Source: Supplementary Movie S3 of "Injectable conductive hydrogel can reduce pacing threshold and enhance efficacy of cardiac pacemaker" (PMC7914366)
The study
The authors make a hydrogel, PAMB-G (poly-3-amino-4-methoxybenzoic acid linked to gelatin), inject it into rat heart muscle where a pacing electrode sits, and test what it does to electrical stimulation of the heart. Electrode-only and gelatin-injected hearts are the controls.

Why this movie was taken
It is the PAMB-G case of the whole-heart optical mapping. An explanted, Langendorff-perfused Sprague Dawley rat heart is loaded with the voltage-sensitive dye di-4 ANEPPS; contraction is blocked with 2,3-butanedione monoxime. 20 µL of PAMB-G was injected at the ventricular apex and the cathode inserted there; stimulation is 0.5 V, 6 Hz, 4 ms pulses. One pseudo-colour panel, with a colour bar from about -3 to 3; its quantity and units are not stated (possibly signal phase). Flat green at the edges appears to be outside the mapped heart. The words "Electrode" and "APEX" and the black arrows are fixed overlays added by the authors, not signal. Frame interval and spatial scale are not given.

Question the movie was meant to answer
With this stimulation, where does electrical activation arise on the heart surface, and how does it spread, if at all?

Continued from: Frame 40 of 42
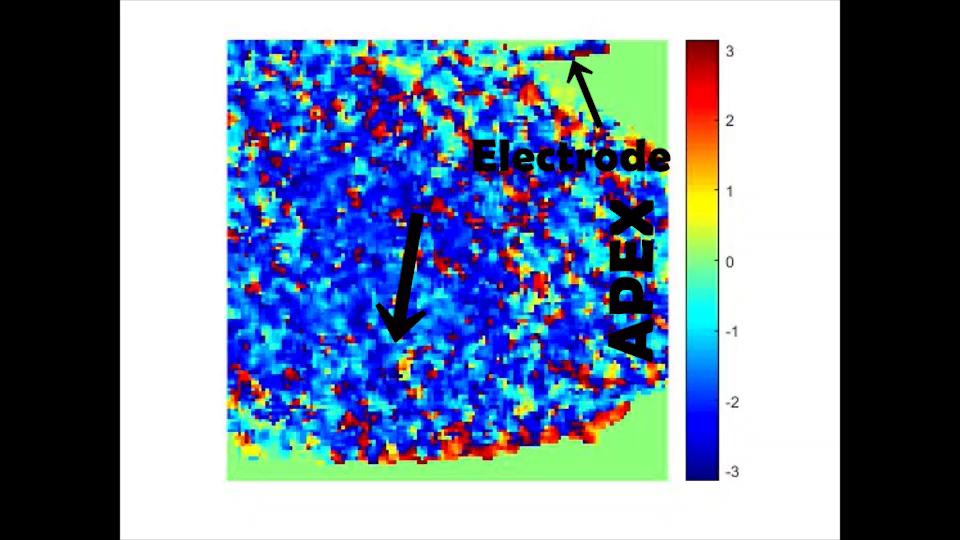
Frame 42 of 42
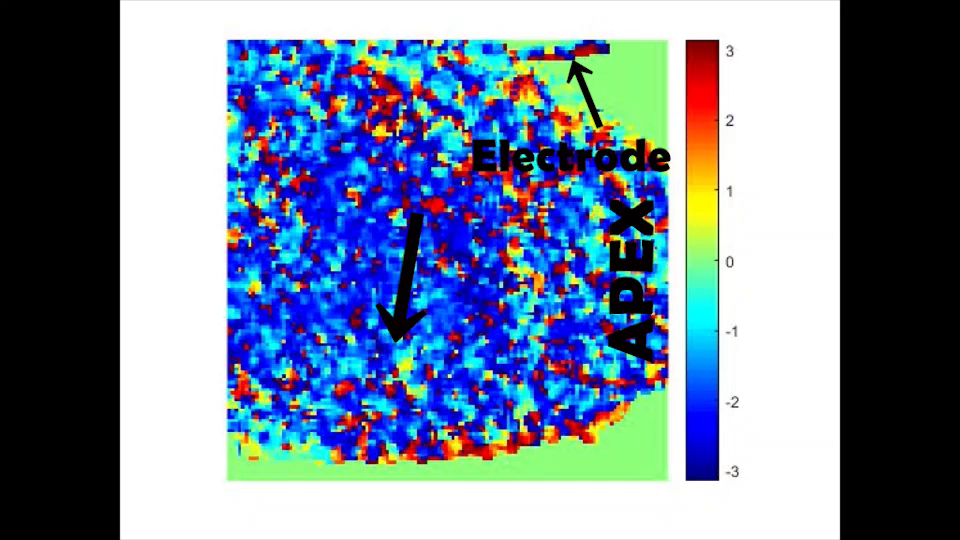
The ventricular wall ends the recording still short of its next cycle, with no second wave launched. Much of the central wall holds near −2 to −2.5. Wrapped muscle between the electrode and the basal wall expands into a larger cluster at +2 to +3, and a patch at the arrow's tail consolidates. On the apical side, a cluster that had already wrapped slides from about +2.5 to +1.5, as advancing phase would.

The earlier order is gone: near, central and opposite walls now read almost alike, new wrapped clusters also appear toward the opposite margin, and some wrapped points beside the arrow return to near −3. Phase should not run backward, so weak signal as the myocytes approach rest probably contributes.

Overall, the movie shows one broad electrode-first sequence crossing the wall, best explained by conduction through coupled myocytes from the paced region. The electrode-only and gelatin hearts run the other way, from base to apex, so this direction supports pacing from the PAMB-G site. It does not show repeated capture, because it covers less than one cycle and gives no pulse timing, and one heart per condition cannot by itself establish the gel's effect.

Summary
Ventricular myocytes share current through gap junctions, so muscle excited at one site can activate the rest; di-4 ANEPPS reports their voltage, here probably shown as phase, since the bar runs to about ±π and values wrap from −3 to +3. Timing is by frame number only. In frame 1 most of the wall shared values near 2–3. By frames 3–5 muscle beside the electrode fell first, to about 1.2–1.5, and by frame 8 a smooth gradient ran from there to the opposite margin, still near 2. The level of 1 reached the near wall at about frame 7 and the opposite wall at about frame 13. This order fits conduction from the paced region. Each region then slowed sharply at about −0.6, electrode side first (about frames 13–20), probably as upstroke gave way to repolarisation. From frame 27 muscle beside the electrode became too mixed to lead, and by frames 38–42 all regions read nearly alike, about −2 to −2.4. Scattered points jumped from −3 to +2 to +3, mainly near the electrode and then more widely, but no connected second wave formed.

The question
Largely answered for one sequence. Activity leads in the muscle beside the electrode and spreads across the ventricle to the opposite margin, roughly along the authors' arrow. Frames 3–17 show this best; the order weakens to frame 36 and is then lost. The spread is a broad gradient in timing, not a sharp front, and shows no organised re-entry. In the electrode-only and gelatin hearts the sequence instead runs from base toward apex, where the authors report an unchanged autonomous rhythm. The reversed direction therefore supports pacing from the PAMB-G site over a spontaneous beat. What remains open is whether each pulse captures, since the movie covers only about 70% of a cycle and shows no pulse times, and whether the gel is the cause, since each movie shows one heart. That the fast fall is the upstroke is probable, not shown.

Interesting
First, muscle at the basal end of the opposite margin stays late: about 1.7 at frame 14, 0.5 at frame 27 and −0.3 at frame 36. It passes zero near frame 34, some 17 frames after its neighbours, and without their fast fall. It could be slowly conducting muscle, non-ventricular tissue or poor edge signal. The lag is clear, its cause uncertain. Raw voltage traces, pacing from another site and histology would test this.

Second, the early lead is a broad patch reaching from the electrode into mid-wall (frames 5–8). Conductive gel may excite a wide area, or deep or Purkinje activation may surface over it. Optical signals also average over a volume of tissue, which slows recorded upstrokes [PMC6798176], and phase smoothing could broaden it further. My confidence is low. Faster unfiltered mapping, with the gel's extent labelled, would separate these.

Third, the delay of about 5–6 frames seen in the fast leg has almost vanished by frames 38–42, so regions excited in sequence seem to finish nearly together. Later-activated muscle may have shorter action potentials, or late noise may hide the delay. Action-potential durations from raw traces, compared between paced and spontaneous beats, would decide.

